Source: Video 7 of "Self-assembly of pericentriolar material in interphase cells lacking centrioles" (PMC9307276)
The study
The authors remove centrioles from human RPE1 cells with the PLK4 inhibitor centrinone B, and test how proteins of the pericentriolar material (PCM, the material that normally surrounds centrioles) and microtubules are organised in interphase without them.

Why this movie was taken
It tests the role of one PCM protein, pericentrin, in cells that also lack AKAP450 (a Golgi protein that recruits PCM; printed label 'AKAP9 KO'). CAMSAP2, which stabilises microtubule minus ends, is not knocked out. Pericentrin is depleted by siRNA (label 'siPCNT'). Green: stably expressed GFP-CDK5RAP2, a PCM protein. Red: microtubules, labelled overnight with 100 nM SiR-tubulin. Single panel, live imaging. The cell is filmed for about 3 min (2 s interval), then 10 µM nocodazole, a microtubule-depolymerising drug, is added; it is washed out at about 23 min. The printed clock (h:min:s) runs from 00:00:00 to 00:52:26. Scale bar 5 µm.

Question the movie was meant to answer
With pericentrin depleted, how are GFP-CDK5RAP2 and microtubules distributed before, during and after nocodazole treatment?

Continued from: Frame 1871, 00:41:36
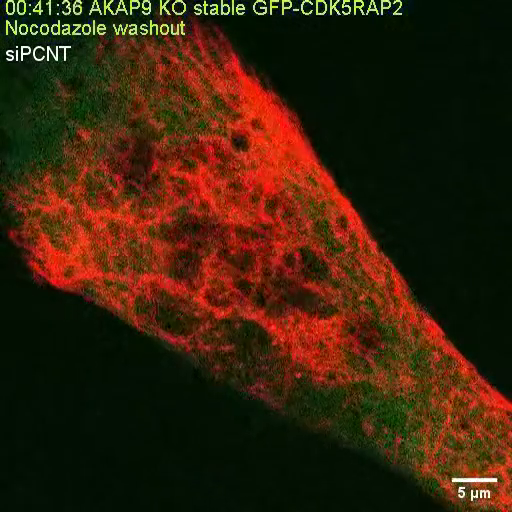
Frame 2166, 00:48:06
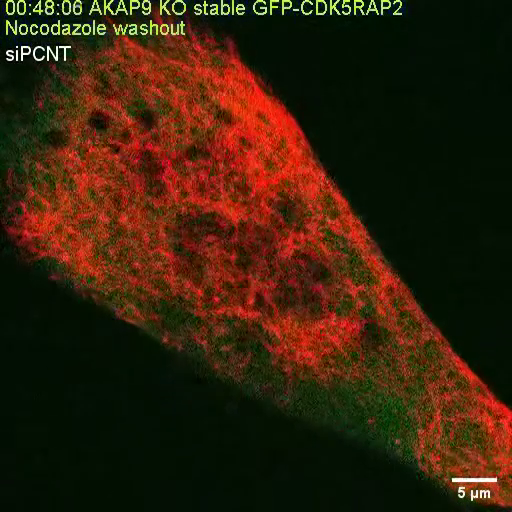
The cell is spreading its microtubules back through the lobed side, so the uneven array described at 41:36 was temporary, apart from the flank band. SiR-tubulin filaments re-enter the cleared rim from about 42:40, and by 48:06 only a narrow microtubule-poor strip remains at its edge. Meanwhile the dense far corner and its inward bundle loosen into a mesh, mostly by 44:48, and the margin there draws in by about 2 µm. Dynamic ends growing into the rim, with bundles splaying or sliding apart, would explain both, though tilt or focus drift may add to the effect. The flank band stays thickest at its lobed end, and the mesh beneath the central regions persists.

The large vacuole becomes indistinct, shrinking or overlain by filaments, while small vacuoles of 1–2 µm stand out near the rim from 45:58, whether newly formed or newly in focus.

GFP-CDK5RAP2 remains a haze, clearest along the microtubule-poor margin near the tail. About 25 minutes after washout, the cell has an extensive network but no visible aster or compact CDK5RAP2 focus.

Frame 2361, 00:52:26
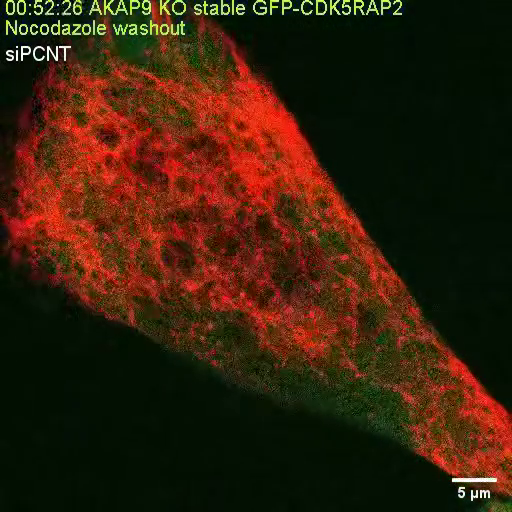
The cell finishes the movie with a dense microtubule network that is still shifting and has no common origin. SiR-tubulin fills the last microtubule-poor strip at the lobed rim by about 50:18, then concentrates again along that rim and its far corner, probably as growing ends meet the edge and bundle. The dense patch beneath the central rounded regions thins into a looser mesh by 52:26, through sliding, turnover or focus drift. The flank band stays thickest at its lobed end.

Small vacuoles in the lobed side change position as microtubules bend around them; a larger pocket, about 3 µm wide, is outlined by filaments around 51:02, perhaps the former large vacuole.

GFP-CDK5RAP2 becomes visible in a smooth area about 5 µm across beyond the lobed end of the flank from 51:02, with separate microtubule strands beside it. Its breadth and lack of radiating filaments suggest cytoplasm in a new protrusion, not a PCM focus. Without a visible compact CDK5RAP2 centre, this cell rebuilt an extensive network, consistent with dispersed nucleation and end stabilisation, though the movie cannot identify the factors responsible.

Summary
This cell can maintain and rebuild microtubules without a visible central organiser. At the start, SiR-tubulin shows a dense band along one flank and a tangled mesh elsewhere, while GFP-CDK5RAP2 is a cytoplasmic haze. Nocodazole, which stops free tubulin from re-polymerising, is labelled from about 03:02 and visibly breaks up the network within half a minute. Bundles go last, and by 11:38 mostly dots and short fragments remain. Meanwhile the band-tip end retracts, lobes and blebs form and a broad protrusion swells; by 18:14 the cell's contents have moved back toward the tail, probably driven by actomyosin. Washout is labelled from about 23:22. After a lag of about three minutes, polymer begins to rise from about 26:30 in many places at once and forms a dense mesh by 29:30. Bundles then line the cell edges (31:50–36:16), thin temporarily at the lobed rim (41:36) and refill it (48:06–50:18). CDK5RAP2 forms no large or lasting focus; only isolated submicron specks appear for a minute or two, none with an aster. Dispersed nucleation with minus-end stabilisation, perhaps by CAMSAP2, would explain this, but neither was imaged.

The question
Before, during and after nocodazole, most GFP-CDK5RAP2 stays dispersed. The exceptions are specks about 0.5 µm across: beside the upper rounded region (about 01:30–04:50), in the cleft between the central regions (clearest 13:20–16:00), and during regrowth (26:30 and 27:34–29:30). Microtubules form a non-radial network before the drug (00:00), fall to dots and fragments (18:14, 22:40), and regrow throughout the cytoplasm without an aster (27:50, 29:30, 52:26). The movie answers clearly for the microtubules and for the absence of a large CDK5RAP2 cluster under nocodazole. It answers only partly before the drug and after regrowth, because intense tubulin signal may hide small foci. Focus shifts and dropouts (23:54, 27:44, 33:14) add limits. In the study's AKAP450-knockout cell without pericentrin siRNA, many bright clusters persist through nocodazole, and a pericentrin-depleted cell also lacking CAMSAP2 is hazy like this one. That comparison supports a role for pericentrin in clustering, although it rests on single cells with different displays.

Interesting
1. Cytoplasm surges into a protrusion and back while polymer is nearly absent: a vacuole-like body travels about 14 µm out and 12 µm back, and the central rounded regions follow by about 6 µm on the return. Blebs on the retracting flank (07:18–09:20) fit RhoA-driven contractility released by microtubule loss. I am confident of the movement, moderately of the cause. Blebbistatin or ROCK inhibition, with an actin or myosin reporter, would test it.

2. Microtubules rebuild a dense band along the same flank that carried one before the drug. Cell shape or cortical attachment may order the array without a centre. Recurrence is clear, the mechanism uncertain. Micropatterned cells and tracking of growing ends with EB3 could separate these.

3. Several rounded regions, low in CDK5RAP2, sit centrally throughout. They keep their arrangement and move as one block, unlike the mobile vacuole, so they are probably lobes of a misshapen nucleus or several joined nuclei, perhaps from faulty divisions. My confidence is moderate. A live DNA dye and a nuclear-envelope marker would decide, and filming earlier divisions would test the origin.

